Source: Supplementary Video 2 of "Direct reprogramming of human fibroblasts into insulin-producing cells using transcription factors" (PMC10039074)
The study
The authors deliver five developmental transcription factors (Neurog3, Pdx1, MafA, Pax4, Nkx2-2) to human foreskin fibroblasts with adenoviruses, and test whether the cells take on features of insulin-producing pancreatic β cells.

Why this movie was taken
It is the control for calcium imaging of the factor-treated cells. It shows parental HFF1 fibroblasts that received none of the factors. Cells are loaded with a green calcium indicator dye (Fluo-4-AM in the methods; the video description says Fluo-2), which is brighter when cytosolic calcium is higher. Single field, confocal microscope, 40x oil objective, 37 °C. The label at top left gives the solution: glucose 2 mM at the start, glucose 20 mM + KCl 30 mM at the end. The methods give about 5 min low glucose, 10 min high glucose (written there as 22 mM) and 5 min KCl, which depolarises the membrane, with images every 1.8 s. The printed clock runs from 0 to about 23 min. Scale bar 25 µm.

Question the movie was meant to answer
Does the calcium signal in untreated fibroblasts change, or not, when glucose is raised and when KCl is added?

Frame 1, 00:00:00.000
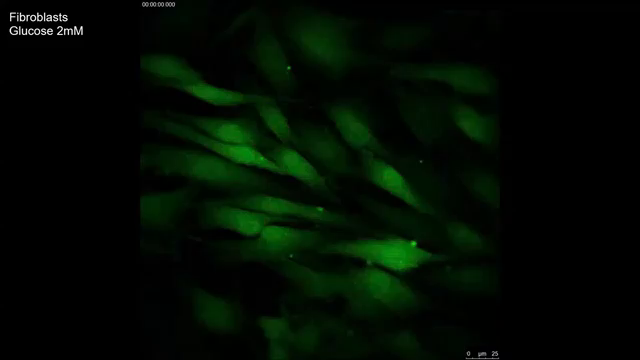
These human foreskin fibroblasts are resting in 2 mM glucose, holding cytosolic calcium low by pumping it out of the cell and into the endoplasmic reticulum. They lie as a crowded, roughly parallel sheet of tapered spindles, the usual form of cultured dermal fibroblasts, and the Fluo dye fills their cell bodies and fades into the thin processes. The rounded, slightly brighter centres are probably nuclei, where the dye also enters and the cell is thickest. Some cells are several times brighter than neighbours, but a single-wavelength dye cannot separate higher calcium from more dye, thicker cytoplasm or better focus, so each cell must be judged against its own baseline.

The experiment asks whether these cells have β-cell excitability. In β cells, glucose metabolism raises ATP, closes K-ATP channels, depolarises the membrane and opens voltage-gated calcium channels; KCl skips metabolism and depolarises directly. Fibroblasts can raise calcium too, mainly by receptor-driven store release and store-operated entry, but they generally lack this glucose-sensing coupling and have little voltage-gated calcium current. I would therefore expect little response to glucose and a small one, if any, to KCl. One frame cannot show whether the baseline is steady or spontaneously active.

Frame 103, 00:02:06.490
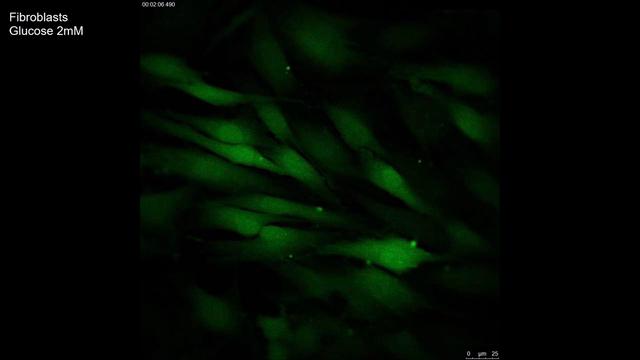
The fibroblasts mostly hold a resting calcium level through these two minutes in 2 mM glucose, with leak into the cytosol apparently balanced by pumping. Against that quiet background a few cells brighten weakly on their own. The spindle right of centre gains about 10% within a scan or two near 0:59 and loses it over the next ten seconds; a left-central spindle gains about 9% near 1:15, most strongly (about 20%) in the process toward its neighbour; and two adjoining cells just below centre gain 7 to 9% together near 1:36. Each rise follows a cell's shape while other cells stay level, so these are probably small spontaneous calcium transients, although a brief local thickening cannot be excluded. Spontaneous oscillations are known in other fibroblasts, for example about a fifth of human lung WI-38 cells (PMC9478493). No wave crosses the field, and the bright and dim cells broadly keep their ranking, which probably reflects dye load, thickness or depth.

The larger change is shared: most cells brighten slightly until about 1:15, then lose roughly a fifth of their signal by the end, while a few thin cell margins come into view. A focus shift explains this better than a coordinated fall in calcium. Small rises must therefore be judged cell against cell, and nothing here bears on glucose or KCl.

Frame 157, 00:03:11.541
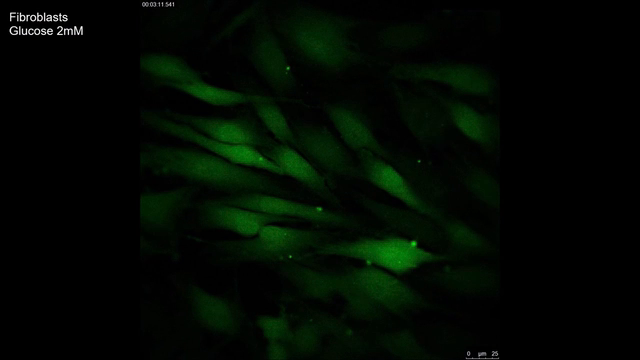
The fibroblasts remain near rest in 2 mM glucose over this further minute. Nearly all cells dim by about 10%, mostly in the first twenty seconds, then stay level with their ranking unchanged, and no rise spreads to a neighbour. The one possible local event is in the spindle right of centre: its upper end brightens by roughly a quarter for a scan or two near 2:58, while its cell body barely changes. That could be a very local calcium release or a brief change in the thickness or position of that end. No cell shows a whole-body transient lasting tens of seconds, so strong sustained activity looks unlikely in this field.

The thin cell margins that had come into view, clearest in the upper right cells, fade again early on. With the shared dimming, this fits a small focus drift rather than cell movement or a coordinated calcium fall, although bleaching or dye leakage may contribute. Glucose and KCl responsiveness remain untested.

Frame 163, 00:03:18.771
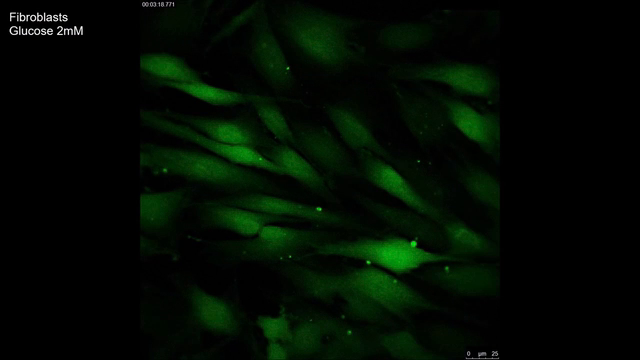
The fibroblasts probably still hold resting calcium in 2 mM glucose. Many look brighter over these seven seconds, but the pattern fits a change of focal plane better than calcium entry or store release. The large spindle cell at lower right and the cells along the right and upper left edges brighten gradually, while several central cells stay level or dim slightly. Small dye-bright bodies beside the cells sharpen or appear at the same time, and one dim cell at right gains perinuclear texture, probably dye held in or around organelles. A cytosolic calcium rise alone would not bring structures outside the cell bodies into focus.

No wave passes between neighbours, though a small calcium rise hidden beneath the focus change cannot be excluded. Because much of the signal returns, the earlier shared dimming was probably mostly focus rather than bleaching or dye loss. The optical baseline is therefore less steady than it seemed, so a modest, field-wide brightening after stimulation would need cautious reading.

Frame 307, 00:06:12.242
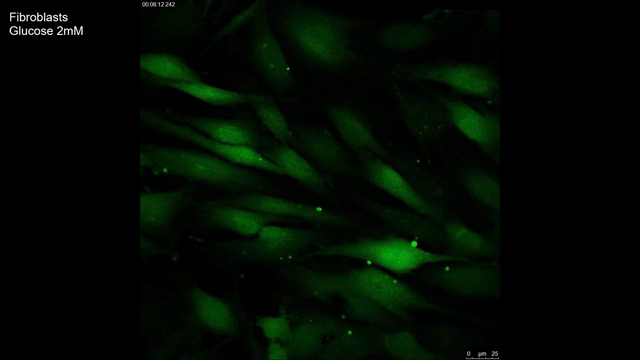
The fibroblasts keep resting calcium low for another three minutes in 2 mM glucose, with pumping still apparently matching leak. No rise passes to a neighbour, and the ranking of bright and dim cells holds. The exception is small: near 5:50 the spindle right of centre gains about 5%, more at its upper end, and loses it within some ten to fifteen seconds while its neighbours stay level. This is probably another weak spontaneous calcium transient.

The brightness gained at the end of the last interval does not fall back over tens of seconds, as a typical store-release transient would. It fades by about 12% over minutes in all cells together, which supports a focus change with some bleaching or dye leakage. A small shared fall in calcium cannot be excluded with this dye.

Most cells keep their outlines and contacts. The large spindle is the exception: its short upper-left tip begins to pull back, by about 2 to 3 µm, probably as adhesions there let go and actomyosin tension draws the tip in.

The label still reads 2 mM beyond the roughly five minutes in the methods, so this quiet period is best taken as extended baseline, not as a failed glucose response.

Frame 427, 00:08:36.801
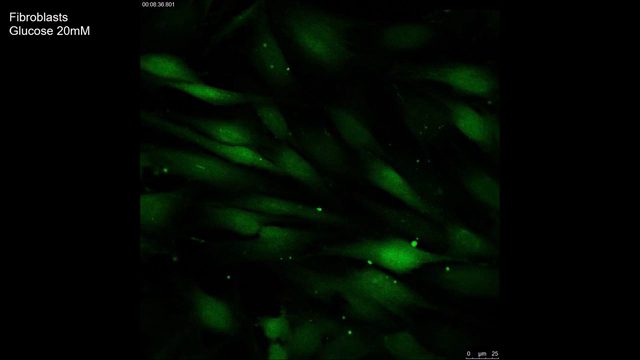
The fibroblasts show no calcium rise as the bath changes to 20 mM glucose. Before the change, the spindle right of centre brightens twice on its own, near 6:22 and 7:03. Its body gains 5 to 8% and its upper end 30 to 40%, each rise taking a few seconds and fading in about fifteen, while neighbours stay level. These are probably spontaneous, locally started calcium transients, so the dye seems able to report small changes here. None follows the switch.

Around the switch, central cells dim by about 6 to 13% over some twenty seconds, starting just before the label changes at 8:22, while edge cells stay level or brighten by up to 14% and dye-bright specks and threads sharpen. This opposite behaviour fits fluid addition nudging a tilted focal plane; a small fall in calcium cannot be excluded.

The large spindle keeps retracting: its thin outer process shortens by roughly 10 µm and its opposite tip by about 3 µm. This was under way before the glucose label, so glucose did not start it.

The label is about 14 seconds old. Even β cells usually need a minute or more to turn glucose into calcium entry, so this rules out only an immediate response. Fibroblasts generally rely on high-affinity hexokinases, near saturation at 2 mM, so extra glucose should raise ATP little.

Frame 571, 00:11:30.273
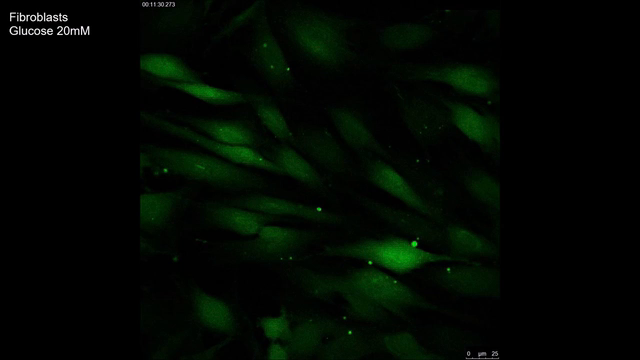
The fibroblasts show no shared calcium response after roughly three minutes in 20 mM glucose, so entry and store release stay low enough for the pumps to hold the resting level. One cell acts alone: the upper of two left-central spindles gains about 7% over some fifteen seconds from 9:54, across its body, then returns to its trend while its neighbour does not change. This resembles the weak single-cell events seen in 2 mM glucose and is probably a spontaneous calcium transient; it recruits no neighbour and is not repeated here. β cells commonly begin their calcium rise within one to a few minutes, so the field's silence counts against fast glucose coupling, although a late response is still possible.

The other changes look optical. Specks and threads soften and partly sharpen again, and most cells end about 8% dimmer, probably from focus drift with bleaching or dye leakage.

The cells probably take up and metabolise the extra sugar, but Fluo does not report that. The large spindle continues to draw in both ends, the outer process by about 5 µm and the opposite tip by 2 to 3 µm, at a slower pace than before the glucose change, while other outlines hold.

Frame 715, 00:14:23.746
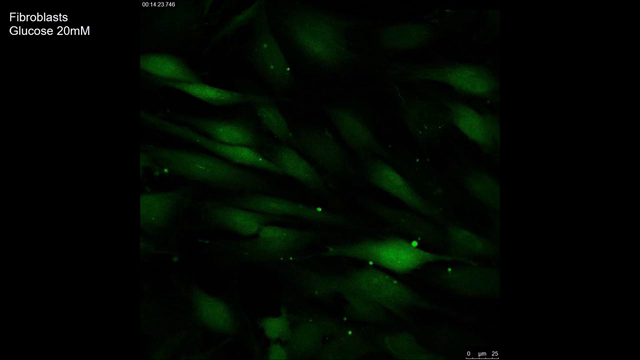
The fibroblasts stay without a shared response through about six minutes of 20 mM glucose, so the extra sugar still does not visibly raise cytosolic calcium. The only candidates are very weak and single-celled: a gain of about 4% in the spindle right of centre near 12:22 and about 6% in an upper-left spindle near 13:30, each gone in ten to twenty seconds. They are close to the limit of what focus drift allows and are no larger than the events seen in 2 mM glucose. No cell passes a rise to a neighbour, and the ranking holds. A delayed response is now less likely: β cells would usually have started a sustained rise or slow oscillations by this time.

Several cell bodies end slightly dimmer, while fine threads become clearer. This probably reflects focus drift plus gradual bleaching or dye leakage, although a small fall in calcium cannot be excluded. The large spindle keeps drawing in its outer process by about 5 µm and its opposite tip by 2 to 3 µm.

As a control, this suggests that glucose addition, with its handling and any small osmotic change, is not enough to trigger large calcium entry or store release. Because these cells received no adenovirus, they cannot control for infection itself. KCl must still test their response to direct depolarisation.

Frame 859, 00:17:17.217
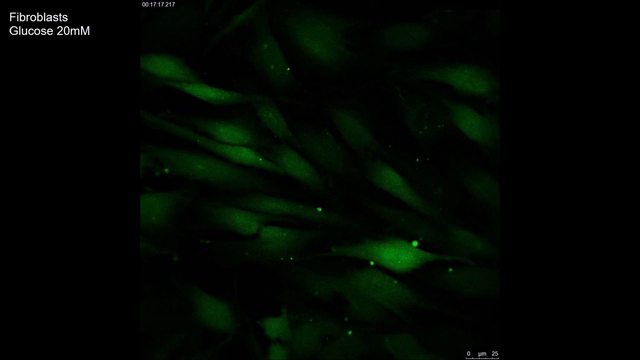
The fibroblasts give no shared response after almost nine minutes in 20 mM glucose, close to the ten planned in the methods, so the absence of a β-cell-like glucose response is well supported for this field. Two cells brighten alone. A left-central spindle rises about 9% near 14:49, and about 20% in the process toward its neighbour, then decays over half a minute; this is the cell and process that brightened in the first two minutes. The cell at lower left gains about 7% near 16:02 for under ten seconds. Both are probably weak spontaneous calcium transients. They do not spread, repeat or outlast the events seen before glucose, so they are poor evidence for glucose coupling. In β cells, a sustained rise or repeated oscillations would normally have appeared by now.

Many cell bodies dim by about 7%, the edge cells more, probably through slow bleaching, dye leakage or focus drift, with a small fall in calcium still possible. The cells keep most of their dye, which suggests intact membranes. The large spindle's retraction slows, both ends moving only 2 to 3 µm.

The small transients suggest that the dye can follow calcium here, but no deliberate stimulus has yet raised it. If KCl also fails, ATP, histamine or an ionophore would separate unresponsive cells from an insensitive recording.

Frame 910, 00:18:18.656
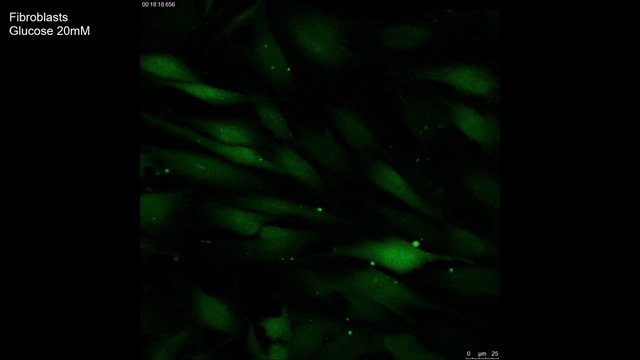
The fibroblasts still show no clear calcium response after about ten minutes in 20 mM glucose. Central cell bodies dim by 3 to 10%, while cells toward the edges, including the upper-left, right-edge and lower-edge cells, brighten by about 10%. The same two groups diverged at the glucose switch, so a slow shift of a tilted focal plane explains this better than calcium entry in some cells, and no rise passes between neighbours.

About ten seconds before the end, a right-edge cell is briefly sheared into horizontal steps, as happens when a sample is jolted during a line scan. Its outline then returns, so the fibroblasts did not contract. This is close to the planned time for KCl, so the jolt may be fluid being added, but the label still reads glucose and depolarisation cannot be assumed.

Afterwards, faint cells and processes appear along the lower left and upper edges, while specks sharpen. A shift in focal plane probably brings these thin parts into view. A small calcium rise in the lower left cells cannot be excluded; a true rise should continue or decay while focus stays stable.

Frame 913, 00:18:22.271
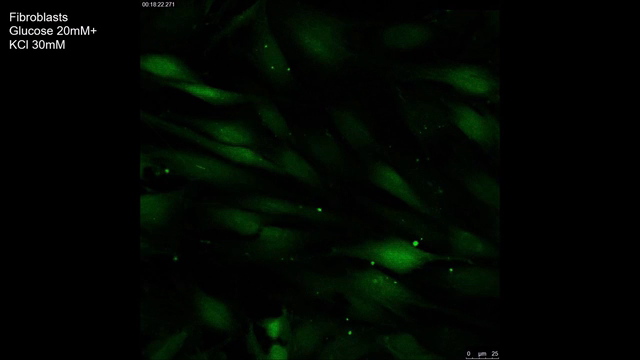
The fibroblasts show no shared calcium rise as the label changes to 30 mM KCl. Raised external potassium should shift the potassium equilibrium potential to roughly −40 mV and depolarise the cells, and in a β cell voltage-gated channels would then admit calcium within seconds of KCl arriving. Here the cells split by place instead. Within a scan or two the central spindles and other central cells lose about 10 to 25% of their signal and the large spindle about 12%, while cells in the upper left and toward the right and lower edges brighten.

The compact cell at the lower edge rises most, by about 40% and in a concentrated patch, but a right-edge cell gains about a quarter at the same time, and granules in the cell below the large spindle sharpen at once. These cells had already been brightening and dimming together whenever focus drifted during baseline and glucose, so a jump in focal plane is the more likely cause. A smaller calcium rise hidden within it cannot be excluded; it should persist after focus settles.

The label is under two seconds old. The earlier jolt may mark the actual addition, but mixing time is unknown, so KCl responsiveness remains undecided.

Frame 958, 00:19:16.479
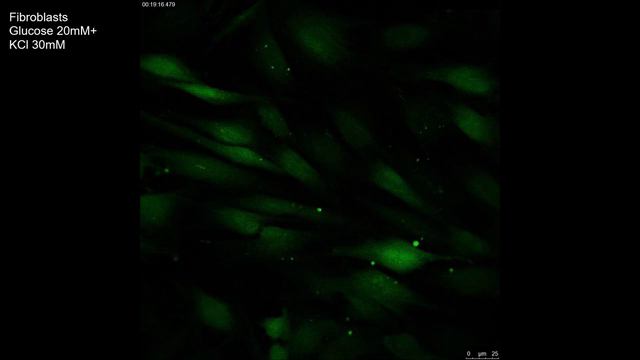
The fibroblasts show no field-wide calcium rise through almost a minute labelled 30 mM KCl, so any depolarisation is not driving detectable shared calcium entry. In β cells, KCl typically raises calcium within seconds and keeps it elevated while the depolarisation lasts. Here the large spindle and the central cells, which had just lost signal, stay level or dim slightly more, and no rise passes between neighbours. The likely reason is too little functional voltage-gated calcium current, although membrane potential is not measured and delivery of the KCl is inferred from the label.

The compact cell at the lower edge, crossed by scan streaks at the start of the interval, keeps its bright patch for most of the minute. Its signal declines steadily, by about a fifth over fifty seconds, then drops sharply in the last few. A right-edge cell follows nearly the same course, and the granules below the large spindle blur in the same final seconds, so refocusing explains most of the change. The faint cells at lower left fade sooner, within about twenty seconds. A modest calcium rise in the compact cell remains possible because its jump was somewhat larger than its companions'.

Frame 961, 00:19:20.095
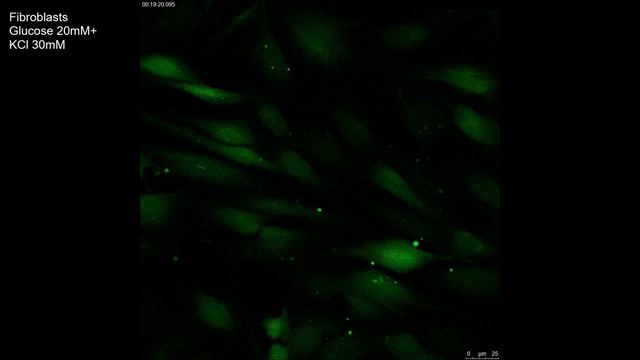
The fibroblasts still show no clear calcium rise about a minute into the KCl label, and the changes over these 3.6 seconds look like another focus shift. The central cells dim by about 5 to 14%, while the upper-left cell and cells toward the right and lower edges brighten by 10 to 20%, one with a better-defined rounded centre, probably its nucleus. In the cell below the large spindle, the granules that had just blurred sharpen again, mostly in the last scan. KCl-driven calcium entry should raise the signal through a cell's cytosol; it would not sharpen granules in one cell as others fade. The large spindle stays about level, and no rise passes between neighbours.

The compact cell at the lower edge recovers with the granules, regaining part of the signal it lost seconds earlier, in step with the right-edge cells. This link strengthens the case that its bright patch at the KCl label was mainly a focus effect, although a small local calcium rise beneath it is still not excluded.

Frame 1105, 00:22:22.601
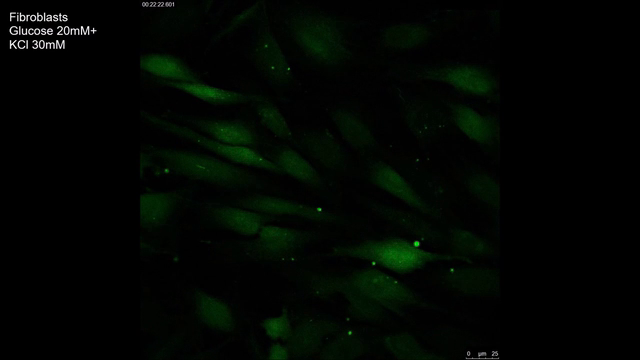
The fibroblasts stay calcium-quiet through about four minutes labelled 30 mM KCl, so depolarisation, if delivered as labelled, is not producing a detectable sustained rise. No cell brightens and holds its signal or recruits a neighbour, none shows the weak solitary transients seen earlier, and the large spindle stays the brightest. The compact cell at the lower edge ends about a sixth dimmer without regaining its patch, as do the right-edge cells that moved with it. In β cells, voltage-gated entry would typically have raised calcium early and kept it above baseline; these cells probably have too little of that current.

Most edge cells dim while several central cells hold level, and the granules below the large spindle fade, which suggests focus drift plus bleaching or dye leakage. Depolarisation can also lower calcium in non-excitable cells by weakening the driving force for entry, but dimming at a similar pace began before KCl, so it is poor evidence for that. The cells keep their outlines; the large spindle's tips draw in only about 1 to 2 µm more, so KCl provokes no visible contraction or swelling. Without a positive stimulus, how large a rise the dye would show here remains unproven.

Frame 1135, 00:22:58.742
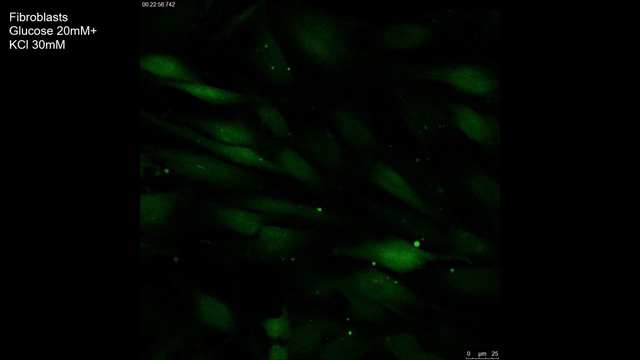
The fibroblasts remain calcium-quiet as the KCl period nears its planned five minutes, with no visible change beyond frame-to-frame flicker over these 36 seconds. The large spindle and its neighbours hold their signal and ranking, and the compact cell at the lower edge stays about level. Granules in the cell below the large spindle vary slightly in clarity without a matching rise in its cytosol, which again points to focus.

Across the recording, untreated fibroblasts show no clear shared or sustained calcium response to glucose or to labelled KCl. The few weak single-cell transients came in baseline and in high glucose, and none stands out under KCl, so they look spontaneous rather than evoked. This fits cells lacking both β-cell glucose coupling and enough voltage-gated calcium current, though the KCl result bears on the second more directly, since depolarisation bypasses metabolism. Small or second-long events could be hidden by focus drift and by the fading signal. With membrane potential unmeasured and no positive stimulus shown in these cells, the movie cannot separate absent channels from incomplete depolarisation.

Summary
These untreated human fibroblasts keep cytosolic calcium low, presumably by balancing leak against pumping. In β cells, glucose-derived ATP closes K-ATP channels, and the resulting depolarisation opens voltage-gated calcium channels; KCl bypasses metabolism. Fibroblasts generally lack this coupling, although voltage-dependent calcium currents have been reported in human lung fibroblasts (cited in PMC9478493).

No wave or shared calcium rise appears in 2 mM glucose (0 to 8:22), 20 mM glucose (8:22 to 18:22) or labelled KCl (18:22 to 22:58). A few cells brighten weakly and alone, by about 5 to 12% for ten to thirty seconds: six times in baseline (0:59, 1:15, 1:36, 5:50, 6:22, 7:03), three in high glucose (9:54, 14:49, 16:02), besides two fainter candidates, and none clearly under KCl. These are probably spontaneous transients.

Focus drifts throughout. It jumps at 3:18, shifts near the glucose switch, and jumps again at the KCl label, when central cells lose 10 to 25% while edge cells, most of all a compact cell at the lower edge, brighten and then decline over about fifty seconds. Most cells fade from about 3:30 onward, typically losing over 40% by the end relative to the first minute. The large spindle slowly retracts both ends.

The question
The signal does not rise across the cells when glucose is raised or when KCl is labelled as added. The movie answers clearly for large or sustained responses: compare 06:12 (2 mM) with 14:23 (six minutes in 20 mM), then with 19:16 and 22:58 (KCl). In the companion Video 1, one factor-treated cell under the same solution labels spikes repeatedly and reaches roughly twice its pre-KCl signal under KCl, so the dye and protocol can report a rise, at least in that cell.

It answers only partly for small events. The single-cell transients are not more frequent after either addition, but they are few. The compact cell at 18:22 moves with its focal companions, so focus is the likeliest cause; a smaller rise beneath it is not excluded. Without a positive stimulus in these cells or a membrane-potential measurement, the movie cannot show why they are silent. With no adenovirus, it also cannot control for infection.

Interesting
First, single fibroblasts seem spontaneously active. The spindle right of centre brightens at least four times in the first eight minutes, three of them strongest at its upper end, and a left-central spindle brightens at 1:15 and again at 14:49, strongest in the same process. Local store release at a cell end could explain this. Spontaneous oscillations occur in about a fifth of WI-38 lung fibroblasts (PMC9478493). Confidence is moderate, because local thickening could mimic it. A ratiometric dye and store depletion with thapsigargin would test it.

Second, the large spindle draws in both ends: its outer process shortens by roughly 20 µm between about 6:00 and the end, fastest before 12:00, and its upper-left tip by about 15 µm from 3:30. Retraction began before glucose and slowed before KCl, so neither started it, and it needed no visible calcium rise. Confidence is high for the movement, low for its cause, perhaps ordinary motility, light stress or loss of adhesion. A membrane label with untreated, less illuminated fields would help.

Third, dye-bright granules beside the probable nucleus of the cell below the large spindle appear sharply at 18:22, blur at 19:16 and return at 19:20. Such quick changes mean focus reveals existing granules rather than new dye uptake. They may be lysosomes or mitochondria holding dye. Confidence is moderate; organelle co-staining and z-stacks would identify them.

